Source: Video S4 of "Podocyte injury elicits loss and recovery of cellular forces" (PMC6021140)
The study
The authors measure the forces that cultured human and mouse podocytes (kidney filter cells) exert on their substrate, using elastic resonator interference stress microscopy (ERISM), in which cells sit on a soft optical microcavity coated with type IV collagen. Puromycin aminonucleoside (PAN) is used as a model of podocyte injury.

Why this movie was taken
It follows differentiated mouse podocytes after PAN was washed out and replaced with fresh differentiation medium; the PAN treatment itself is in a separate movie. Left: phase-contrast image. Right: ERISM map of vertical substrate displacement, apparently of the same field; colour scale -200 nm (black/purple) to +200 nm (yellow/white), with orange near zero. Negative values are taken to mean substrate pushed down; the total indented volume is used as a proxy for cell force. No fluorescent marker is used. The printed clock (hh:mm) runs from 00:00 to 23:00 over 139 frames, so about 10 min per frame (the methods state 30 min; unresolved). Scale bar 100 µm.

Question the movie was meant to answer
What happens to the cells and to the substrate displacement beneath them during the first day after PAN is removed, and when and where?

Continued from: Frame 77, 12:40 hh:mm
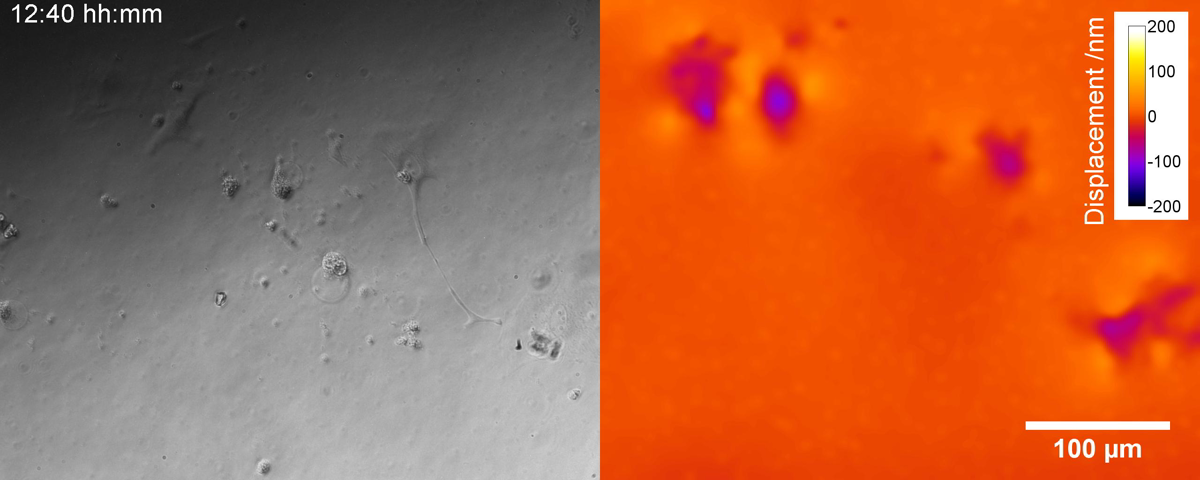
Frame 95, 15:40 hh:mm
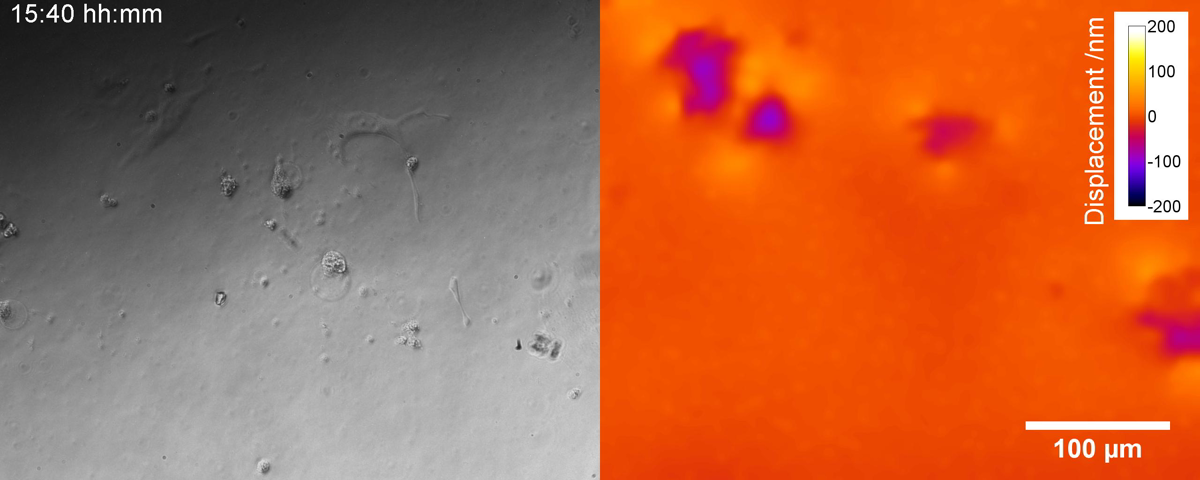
The central group's right-hand podocyte breaks its tether and moves away. Its long process parts mid-shaft between 12:50 and 13:00. The stranded distal piece shortens into a spindle and makes its own tiny dent, about 20 nm deep from 13:40 to nearly 15:00 and fading by 15:40, so it probably keeps some actomyosin and adhesions without a cell body. The main cell's load halves and splits into a U by 13:40-14:10, as its nucleus and a thin sheet advance and leave the granular ball behind on the trailing stump of the process. Its dent regathers about 45 µm away, reaching only about 40 nm. The sheet's smooth concave edge suggests actin tension between anchored ends, and the substrate rises near one end.

The upper-left podocyte centres and deepens its grip, and its indented volume rises by nearly half. Its neighbour elongates into a spindle, with substrate rising near both ends around the central dent, a clear contractile dipole. The cell beside the dark marks withdraws its hub toward the field edge; its dent peaks near 15:20, then eases, though part lies out of view.

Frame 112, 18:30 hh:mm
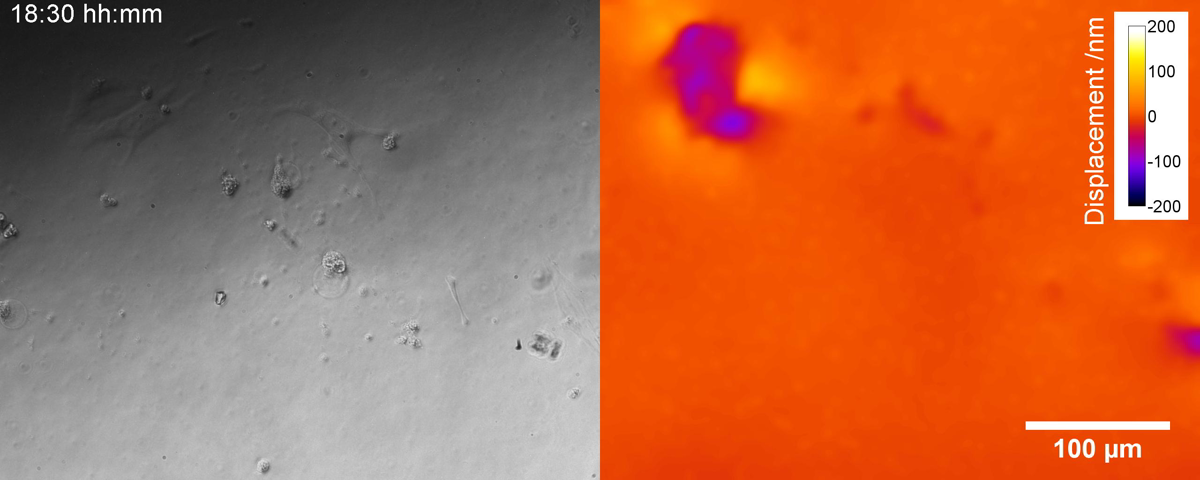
The upper-left podocyte and its neighbour bring their grips together, now the strongest in the field. From 16:10 the neighbour's dent turns oval and moves toward the upper-left cell, touching its patch by about 17:00. By 18:30 they form one curved indentation, with the neighbour's part about 25 µm from where it was, so the neighbour is probably crawling along or under its partner's margin. Both cells become a broad, thin sheet, but phase contrast cannot show whether they share a junction. Their combined indented volume grows by about a quarter. The rise on the inner side of the curve sharpens to about 80 nm while the neighbour's opposite one fades, so its two-ended dipole is gone and pulling is probably concentrated at adhesions there.

The central group's right-hand podocyte loses grip as it thins. Its regathered dent narrows into branches by 16:40 and is only a faint streak by 18:30, so that recovery was temporary. The cell itself stays spread, with a visible nucleus, and extends a new trailing process. The granular ball loses its own trailing strand by 18:00 and is drawn about 20 µm toward the cell, perhaps by residual contraction.

The cell beside the dark marks moves farther out of view, so its shrinking dent cannot be read as lost force.

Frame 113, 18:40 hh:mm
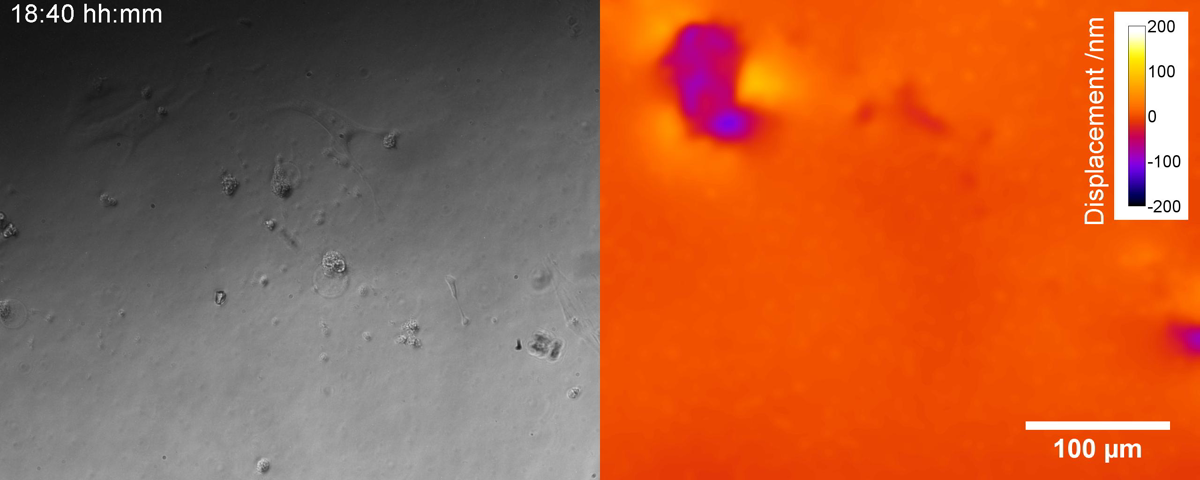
The stranded piece of the central group's right-hand podocyte is still changing shape, more than five hours after it lost its cell body. Both ends stay fixed about 35 µm apart, but its cytoplasm gathers toward the upper end, which becomes a broad wedge, while the lower shaft thins to a thread. Residual actomyosin is probably driving this flow between two surviving adhesions, though passive recoil is possible. A barely visible dip at the upper end at 18:30 is no longer clear, so its activity transmits almost no force.

The upper-left pair holds its grip. The load shifts slightly into the lower, inner end of the shared indentation, which looks more compact, but its depth changes by only about 5 nm, to 110 nm, within its usual fluctuation, and the raised substrate beside it is unchanged. The central group's main cell leaves only its faint streak, so its force has not returned. The cell beside the dark marks keeps a thin, streaked sheet at the field edge, and the lower central bulge remains without a dent.

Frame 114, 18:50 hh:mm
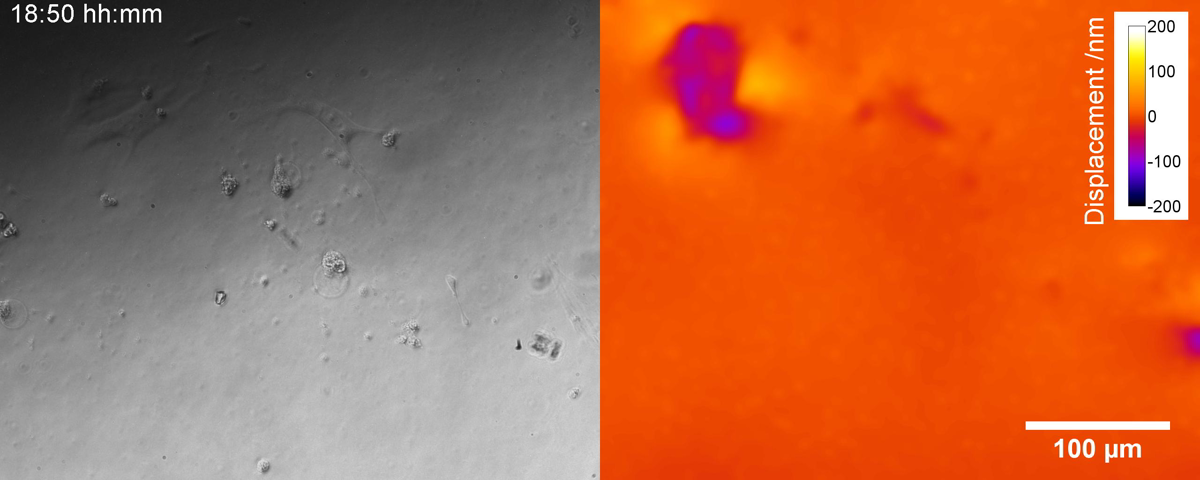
The stranded process piece keeps remodelling between its two anchored ends, and its upper end may be pulling weakly. Its cytoplasm draws into a rounder teardrop there, the shaft beneath thins, and a small swelling persists at the lower end. A very faint dip, under 10 nm, is again visible under the upper end. That fits intermittent residual myosin tension on a surviving adhesion, but the dip is close to noise and passive recoil could also explain the shape.

The upper-left pair relaxes a little. The lower, inner focus of its shared indentation shallows from about 110 to 100 nm and the pair's indented volume falls by several per cent, while the rest of the dent and the raised substrate beside it hold. A change this small in ten minutes is probably ordinary adhesion turnover rather than a lasting loss of strength.

The central group's main cell still leaves only its faint streak. The cell at the field edge shows less of its dent, but it is cut off, so its force cannot be judged.

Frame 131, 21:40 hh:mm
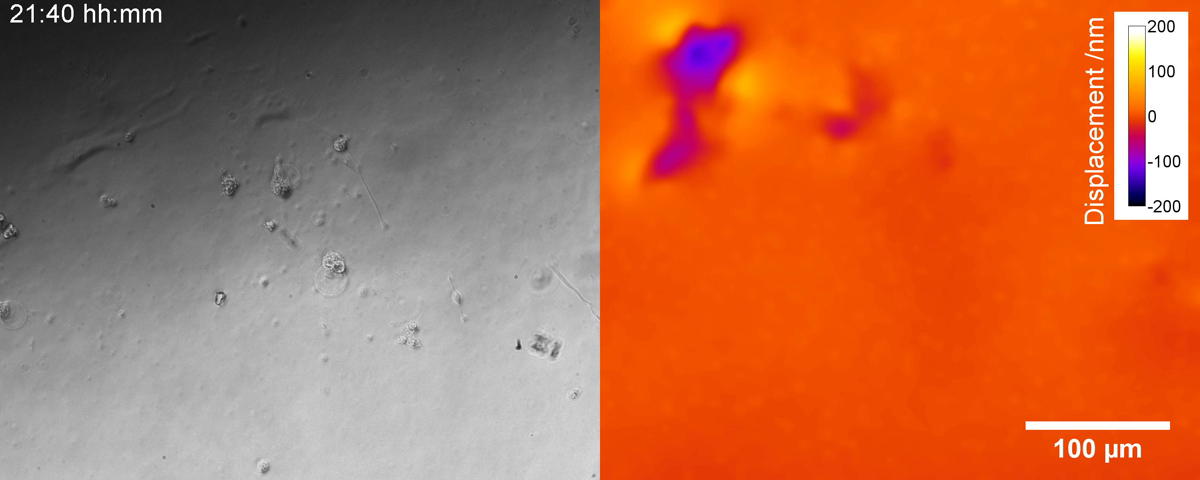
The upper-left pair splits the indentation it had shared into two grips as the neighbour moves on. From about 19:50 the neighbour narrows into a dense spindle, and by 20:20 its end of the dent sends out a tail away from the central group. By 21:40 only a narrow neck joins this elongated dent to the upper-left cell's, which has contracted to a compact core, deepening mostly after 20:40 to about 130 nm. Each cell is probably aligning its actomyosin separately, and the neighbour has probably crawled past its partner, so the merged dent did not mark a lasting mechanical unit.

The central group's right-hand podocyte regains some grip, so my reading of lost force was premature. Its streak gathers into a patch by 19:50, then a focus of about 40 nm as the cell shortens into a compact, nucleated crescent. The granular ball is drawn about 35 µm toward it, probably by this contraction. The cell's second trailing process is left behind beside the ball as another stranded piece, with dips of only about 10 nm near its ends.

The first stranded piece shifts its swelling back toward mid-shaft without a lasting dent. The edge cell leaves a thin strand as its dent passes out of view.

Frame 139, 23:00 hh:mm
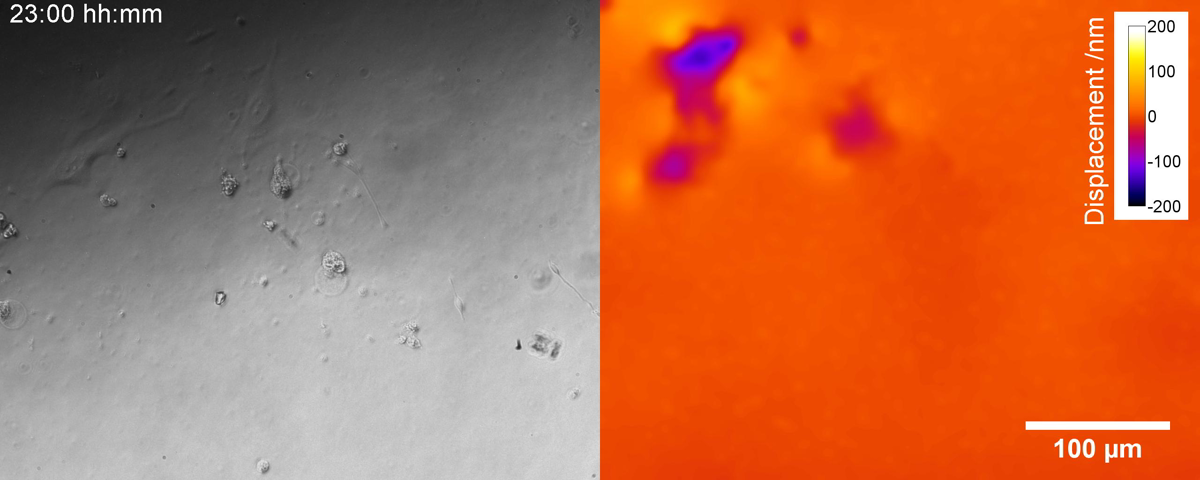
The upper-left podocyte and its neighbour complete most of their mechanical separation. From 22:20 the bridge between their dents forks and weakens; by 22:50 the neighbour's elongated dent has rounded into a compact focus of about 70 nm beneath its body, while the upper-left core holds near 125-140 nm. Each cell is probably gathering myosin load on its own adhesions, as the earlier split suggested.

The central group's right-hand podocyte releases and then rebuilds its grip. Its focus fades into thin branches by 22:10-22:30 as it flattens into a long, faint sheet with a visible nucleus. A broader, lobed dent then forms by 22:50, about 45 nm deep and roughly 10 µm away, with raised substrate beside it, and its indented volume rises about threefold by 23:00, so spreading again precedes force. The faint dip near the granular ball weakens, perhaps as an old attachment unloads.

The small spindle-shaped fragment near the top edge dents the substrate again from about 22:10, by 10-40 nm and unevenly, and another dent enters the corner of the field from about 22:30, probably from a cell outside it. Recovery at 23 hours is therefore real but fluctuating, and confined to a few cells; the lower central cell remains silent.

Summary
Podocytes grip collagen through adhesions loaded by actomyosin; ERISM reads that grip as indentation beneath the cell with raised substrate beside it. At washout (00:00) the cells were retracted and almost silent, apart from a broad, shallow central hollow, probably left by an earlier contraction. The cell near the dark marks respread by about 01:10 and indented the substrate from 01:30. The upper-left podocyte followed between 01:30 and 02:00, the central group's right-hand cell from about 04:20 and the upper-left cell's neighbour at about 07:10. Total indentation climbed from almost nothing to about 250 µm³ by 07:30, then fluctuated between about 200 and 280 µm³. The upper-left cell peaked near 175 nm at 07:30 and relaxed. The right-hand cell peaked near 11:50, broke its long process by 13:00, nearly fell silent by 18:30 and partly regained grip by 23:00. The upper-left pair merged their dents by 18:30 and largely separated them by 23:00. The cell near the dark marks left the field, so its final force is unknown. Two central cells ballooned into clear spheres without gripping and were probably dying or dead.

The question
Largely answered for this field. After PAN removal, some podocytes respread and regained localised force within hours, starting near the dark marks and at upper left (02:20), then in the central group (05:40) and the neighbour (08:40). Most of the gain came in the first seven to eight hours. In the companion PAN-addition movie of the same field, total indentation was about 430 µm³ at the start, rose to about 770 µm³ and then fell to about 30 µm³. By the same measure the washout field ends near 240 µm³, a little over half the starting value. That fraction is rough, because cells cross the field edges. Recovery was patchy, and individual grips rose and fell. One small field without an untreated time control cannot prove that washout caused the recovery.

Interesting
1. Spreading preceded indentation in four podocytes, by roughly half an hour or more. Elsewhere, traction rises faster in adhesions that mature (PMC8009661), so new contacts may need time before bearing myosin load. When dents shallowed, indented volume often fell too, so cells were relaxing as well as sharing load. I am fairly sure of the order, less of the mechanism. Image paxillin and F-actin during ERISM, and inhibit myosin at each stage.

2. Pieces without a visible nucleus indented the substrate: the process stranded by 13:00 (about 20 nm) and two small bodies near the top edge (up to 75 nm at 09:00). In the companion human washout movie a shed process also shortened and briefly dented the substrate. Fragments may keep working actomyosin. I am sure of the dents, but passive recoil could explain some. Stain nuclei, and sever processes by laser with or without blebbistatin.

3. The upper-left pair's dents merged by 18:30, then largely separated by 23:00, while the neighbour's dent travelled roughly 75 µm. The neighbour may simply have crawled past with overlapping footprints, or the cells may have coupled briefly. I am sure of the pattern, unsure of coupling. Label junctions and membranes, then ablate one cell and measure its partner's response.

